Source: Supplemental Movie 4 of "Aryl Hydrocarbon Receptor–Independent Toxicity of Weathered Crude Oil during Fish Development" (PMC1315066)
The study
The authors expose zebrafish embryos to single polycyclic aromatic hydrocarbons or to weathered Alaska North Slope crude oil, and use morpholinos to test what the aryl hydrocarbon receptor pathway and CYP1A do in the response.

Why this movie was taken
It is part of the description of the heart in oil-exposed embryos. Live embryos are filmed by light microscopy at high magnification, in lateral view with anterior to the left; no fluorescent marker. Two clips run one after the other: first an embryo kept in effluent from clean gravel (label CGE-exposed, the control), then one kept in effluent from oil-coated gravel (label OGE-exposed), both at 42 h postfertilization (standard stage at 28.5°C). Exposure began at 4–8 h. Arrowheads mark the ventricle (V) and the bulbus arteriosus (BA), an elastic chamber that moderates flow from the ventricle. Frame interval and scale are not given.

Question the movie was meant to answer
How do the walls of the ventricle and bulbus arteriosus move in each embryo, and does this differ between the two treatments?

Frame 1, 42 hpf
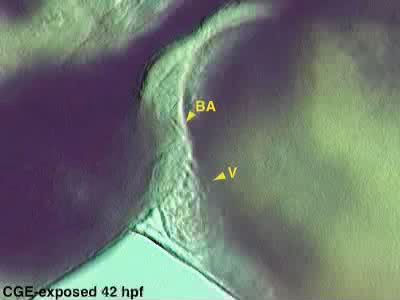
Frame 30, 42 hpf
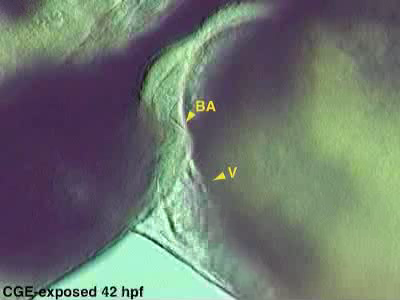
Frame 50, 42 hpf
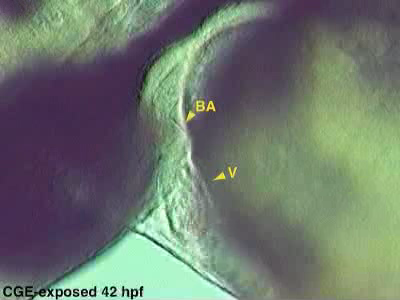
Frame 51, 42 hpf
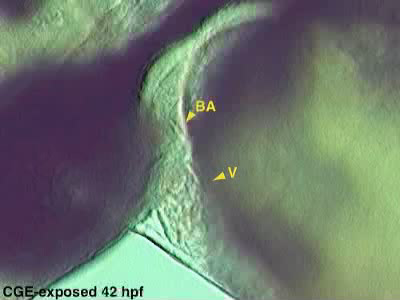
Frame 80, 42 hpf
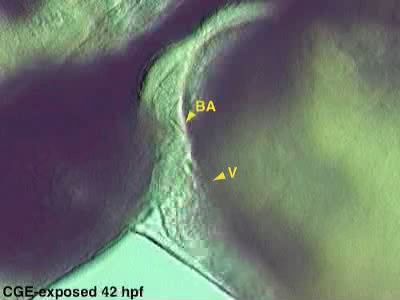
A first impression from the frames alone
The bulbus line repeats once for about every two ventricular-region excursions, in control and oil alike. Seen: the ventricular boundary cycles every 4.85 frames in the control and every 4.45 in the oil-exposed embryo, while the bulbus line repeats about every 9.7 and 8.9 frames. In the control, the junction just below the bulbus follows every ventricular excursion, so the halving seems to occur within a short stretch of outflow. Established: one ventricular ejection should give one bulbus filling. Inference: two motions with the same true rate would alias to the same apparent rate under uniform sampling, so simple undersampling does not explain the split. Either the ventricular region moves twice per beat, for example by atrial contraction and then by its own, or the bulbus responds to alternate beats (mechanical alternans, a slow-recoiling wall, or a 2:1 outflow response). The first is simpler and would double any heart rate counted from this boundary. The control shares the ratio, so it is not an oil effect.

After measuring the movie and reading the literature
Heart outlet line moves every second beat
In both embryos of one movie (2 of 2, one in clean water and one in oiled water), a line in the heart's outlet shifts once for every two movements of the ventricle below it; whether the outlet truly skips beats is untested.

What is untested comes first: no channel marks atrium, ventricle and outlet together, no flow or electrical signal exists, the uncompressed original is unavailable, and the frame rate is unknown. The mechanism is therefore open.

What is seen is clear. In 2 of 2 embryos the line at the bulbus arrowhead moves once for two excursions of the ventricular boundary. In the control the periods are 9.73 and 4.85 frames, in the oil embryo 8.91 and 4.46, giving ratios of 2.004 and 1.998. With a suitable phase offset the line alternates in 21 of 21 beat bins (control) and 22 of 22 (oil); some offsets that straddle the pulse lose the pattern. Half-rate amplitude exceeds full-rate amplitude in both halves of both clips. It stands out in a small patch at the arrowhead, although tissue just left of the line carries some too. The line is not silent at the full rate.

Artefacts were tested as far as possible. The clips are not loops. Uniform undersampling cannot split motions with one true rate, an argument cleaner in the control than in the oil clip. A simplified block-skipping codec fed 1:1 motion made the half rate dominant in 0 of 540 runs, but the real codec was not modelled and block borders surround the oil patch.

The first reader favoured a ventricular region moving twice per beat. This needs two nearly identical, evenly spaced strokes. The half-rate part in ventricle and wall is 0 to 0.23 of the main rhythm and mostly within control, yet the control embryo's ventricle and wall slightly exceed it, so I keep 25% here. Atrioventricular 2:1 block, which the same analysis recovers in Movie 1, spreads half-rate motion across the ventricular region; here it is local.

The reading I prefer, at about 45%, is that the outlet responds mainly to alternate beats. Conduction slows markedly at the zebrafish outflow tract at 36-48 hpf (PMC2430899), so 2:1 block there is conceivable; slow mechanical recoil or a fold is equally open. Against it, a clean-water embryo should not be expected to skip outlet beats, and 0 of 3 other movies show a repeat, though none resolves the bulbus.

Both embryos share the ratio, so this movie gives no reason to call it an oil effect. The source text, Figure 4 and the supplement mention atypical bulbus wall movement but no ratio. Ten title-and-abstract searches found no 2:1 outlet. High-speed calcium imaging of all three segments would decide.

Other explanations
1. The ventricular region moves twice per true beat, e.g. atrial then ventricular stroke: about 25%. For: one ejection should give one filling; weak half-rate signal in CGE ventricle and wall above control. Against: needs two nearly identical, equally spaced strokes; f/2 in ventricle and wall is 0-0.23 of f. The first reader favoured this. Rates in other clips do not settle it because frame rates may differ.
2. Compression artefact: about 15%. For: block-shaped borders, heavy compression. Against: a simple block-skipping simulation of 1:1 motion gave f/2:f above 1 in 0 of 540 runs (maximum 0.93), against 1.81 and 1.47 observed. The real codec was not modelled; keyframes do not decide.
3. Undersampling: about 3%. Uniform sampling gives equal true rates equal aliases. For CGE no low harmonic lands on f/2; for OGE 4f and 5f alias to about 0.103 and 0.121, near the measured 0.112 at a resolution of about 0.01, so this argument is cleaner in CGE (inference).
4. 2:1 atrioventricular block, with the strong motion atrial: about 6%. Such block in Movie 1 puts f/2 across the ventricular region; here f/2 is local. The authors saw no arrhythmias typical of AV block in OGE.
5. Another structure (cells, fold, neighbour) moving every second cycle: about 6%.

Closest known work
Nearest opened: PMC2430899 (passages), calcium mapping of zebrafish. Same: stage 36-48 hpf and the ventricle-outflow boundary, where wild-type conduction slows markedly. Differs: a delay, with no 2:1 outlet block in the passages read. Left as new: the outlet line moving once per two ventricular excursions, in 2 embryos.
PMC1315066 (source, passages): 2:1 block between atrium and ventricle after single PAHs; different boundary and treatment.
PMC6779468 (passages): outlet endothelium is a tube at 56 hpf, and flow in the outlet is bidirectional until valve leaflets function; no alternation in the passages read.
PMC8069607 (passages): outlet origins; nothing on alternate beats in those passages.
PMC11522733, PMC2778180 (not opened, search text only): human pulsus alternans; there stroke strength alternates, here the ventricle hardly does.

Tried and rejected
Loop or splice: no frame lag gives near-identical heart frames. Simple block-skip codec: 0 of 540 runs give dominant f/2; real codec not modelled. Keyframe check: BA states at frames 51, 101, 151 and 201 are all low; they fit the two-beat fold but do not separate 1:1 from 2:1. Movie 2 64 hpf control has peaks at 0.412/0.212, which looked like a repeat, but f/2 is not localised to the outlet (at most about 5 times the median): dropped. Movie 3 control f/2 block: not at a labelled bulbus, not claimed. Using other clips' heart rates to decide which rhythm is the beat: rates vary from about 0.19 to 0.33 per frame and frame rates are unknown, so dropped.

